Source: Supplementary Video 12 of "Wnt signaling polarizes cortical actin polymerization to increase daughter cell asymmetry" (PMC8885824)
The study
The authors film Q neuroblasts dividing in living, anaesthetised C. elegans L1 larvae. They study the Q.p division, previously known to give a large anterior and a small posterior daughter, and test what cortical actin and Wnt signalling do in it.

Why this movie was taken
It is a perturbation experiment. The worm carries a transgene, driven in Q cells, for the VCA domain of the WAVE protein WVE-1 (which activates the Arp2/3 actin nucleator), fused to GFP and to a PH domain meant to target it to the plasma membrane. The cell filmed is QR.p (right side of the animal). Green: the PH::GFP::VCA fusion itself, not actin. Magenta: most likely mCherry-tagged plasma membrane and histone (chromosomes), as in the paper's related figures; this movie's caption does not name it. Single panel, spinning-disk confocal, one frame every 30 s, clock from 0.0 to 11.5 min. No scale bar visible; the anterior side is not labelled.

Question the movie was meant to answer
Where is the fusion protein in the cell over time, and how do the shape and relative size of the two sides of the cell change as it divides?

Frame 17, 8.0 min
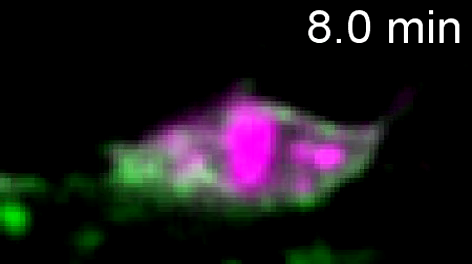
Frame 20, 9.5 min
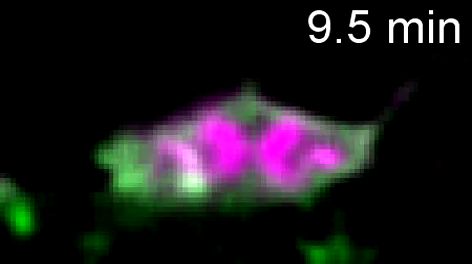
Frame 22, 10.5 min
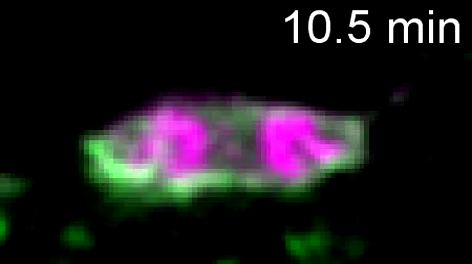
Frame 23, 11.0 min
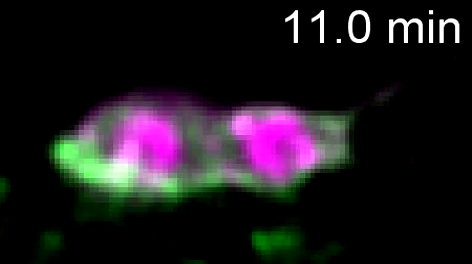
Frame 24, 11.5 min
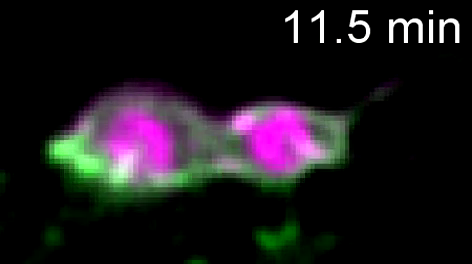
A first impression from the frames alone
An equatorial spike appears before anaphase and lies close to where the furrow later cuts. A small spike over the plate appears at 8.0 min, peaks at 8.5, is still present at 9.0-9.5 and is gone by 10.0. Gauged from the thread-bearing tip, it sits at roughly the same distance as the waist that forms on that surface at 11.0-11.5. So the site may be marked before the chromatids part. Possible causes are a small Arp2/3 protrusion, a membrane reserve flattened as the cortex tightens, or an attachment to a neighbour. A spike at 0.5-1.0 min lies farther from the tip, so this is not simply one permanent anchor. The plate defines the equator, so some agreement is expected by geometry alone.

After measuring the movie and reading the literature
Brief spike near later furrow, probably ordinary
In one dividing worm neuroblast a tiny spike appears above the chromosomes about two to three minutes before the cell pinches nearby, but the chromosomes predict the pinch site about as well and spikes also arise elsewhere in all four cells that could be checked, so nothing shows that the spike marks the site.

The test that would settle this, spike-to-furrow against plate-to-furrow distance in many cells with cortical reporters, cannot be run here. What follows rests on one VCA-expressing cell.

A QR.p neuroblast sits in metaphase for about eight minutes. A small finger then rises from its upper surface. I confirm it: 12, 19, 10 and 9 px high at 8.0-9.5 min, in both channels and unsaturated, with a faint stub at 10.0. The plate is intact in two of these four frames.

Measured from the right tip, the spike lies at 125-136 px, the plate at 123-128 px and the later dip on that surface at 129-133.5 px. The spike is on average 3.9 px and the plate 6.0 px from that dip. This slightly favours the first reader, but the 2 px advantage is under half a native pixel, and another furrow measure at frame 23 (118.5 px) favours the plate. So the spike adds no resolvable information to what the plate already gives.

In this cell 1 of 2 main spikes was near the future furrow. The other, equally tall at 0.5-1.5 min, was 26-42 px anterior of the plate and marked nothing. In the other movies, 3 of 19 pre-anaphase top detections lie within 11 px of the plate: 2 of 11 in the wve-1 knockout, 1 of 2 in Video 5 and 0 of 6 in Video 4. All four assessable cells have off-plate spikes; three also have a near-plate one. Several wve-1 spikes sit 16-21 px from the plate, so a mild equatorial bias remains possible. With two spikes placed uniformly, 19% of cells would show one near the plate, too common to be striking and too rare to prove chance. Videos 1 and 3 have too few early frames to count.

The narrow claim I keep is descriptive: in 1 of 1 VCA cells filmed, a transient protrusion appears over the plate around anaphase onset. My preferred reading is an ordinary mitotic protrusion. Its cause is untested: green is the fusion rather than actin, and VCA-driven growth, tethering, membrane storage or rotation into the plane all remain open.

The source paper does not describe it, Fig. 4c skips those frames and Fig. S3 gives only an actin ratio for PH::VCA. In Fig. 4c the QL.p cell has a bright patch near the equator but no clear spike. The nearest result is the metaphase SCAR-dependent fingers of fly neuroblasts (PMC10331462), which are apical and not said to predict the furrow. What is left as new is one example at another site, of low interest.

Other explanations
Causes of the spike overlap, so these do not sum to one.
1. Early furrow-site marking by an equatorial cue: about 0.08. For: place and timing, and spike nominally nearer the furrow than the plate by 2 px. Against: difference below resolution, other spikes off-site, gone about a minute before ingression, no reporter.
2. VCA-driven Arp2/3 protrusion: about 0.3. For: the fusion is in the spike. Against: spikes occur without WVE-1 (Video 9, 11 detections in frames 1-6) and in cells without VCA; but the Video 9 marker is F-actin, which shows spikes better, so frequency cannot be compared.
3. Membrane reserve flattened as the cortex tightens: about 0.2. For: lost as the surface flattens at 10.0-10.5 min. Untested; area not measured in 3D.
4. Attachment or retraction fibre: about 0.15. For: the cell has threads at its tip. The bright debris below moves irregularly relative to the cell, so a fixed anchor cannot be tested.
5. Focus or processing artefact: about 0.05. Against: four successive frames, both channels, unsaturated. Rotation into one optical plane is not excluded.

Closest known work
PMC10331462 (opened, passages) is nearest: Drosophila neuroblasts form SCAR/Arp2/3-dependent filopodia-like protrusions 0.7-1 um long at metaphase that go after anaphase onset, and a separate set at the furrow after cytokinesis. Same: similar size by my inferred scale, and timing. Differs: fly, apical rather than equatorial before anaphase, not said to premark the furrow.
PMC8174105 (opened, passages): filopodia-like extensions over 0.5 um on fly neuroblasts; cites anterior filopodia in the worm zygote.
PMC8885824 (source, opened): spiky wve-1 cells in Fig. 2a and Video 9, not analysed.
Left as new: only a single example over the plate in a Q.p cell, with no shown role. Seven searches (titles and openings) found no protrusion reported to premark a furrow.

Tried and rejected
- White top-hat (disc 11) found the early spike but missed the visible late one, so not used. The two-flank detector finds both.
- Highest-point tracking could not separate spike from apex.
- Debris as fixed landmark: moves irregularly.
- Minimum thickness as furrow position: 88 px at frame 22, and 118.5 and 129.5 px at frames 23-24, moving with ingression. Using 118.5 px, the furrow would be nearer the plate (123-128) than the spike (125-136). Top dip at frame 22 also varied, 114-147 px. I used the top dip at frames 23-24 because the claim is about that surface.
- Video 3: magenta saturated, plate unusable. Video 4 frames 4-7: neighbour joined to mask, not counted; text labels were erased and may affect some edges. The detector ignores about 22 px at each end, and by eye misses a small corner projection at Video 4 frame 20.
- My first report called MOESM6 'ARX-2/F-actin type'; it is Video 5 (F-actin, QL.p). It also said wild-type movies lacked spikes; the detector shows off-plate spikes in Video 4 and one near the plate in Video 5.

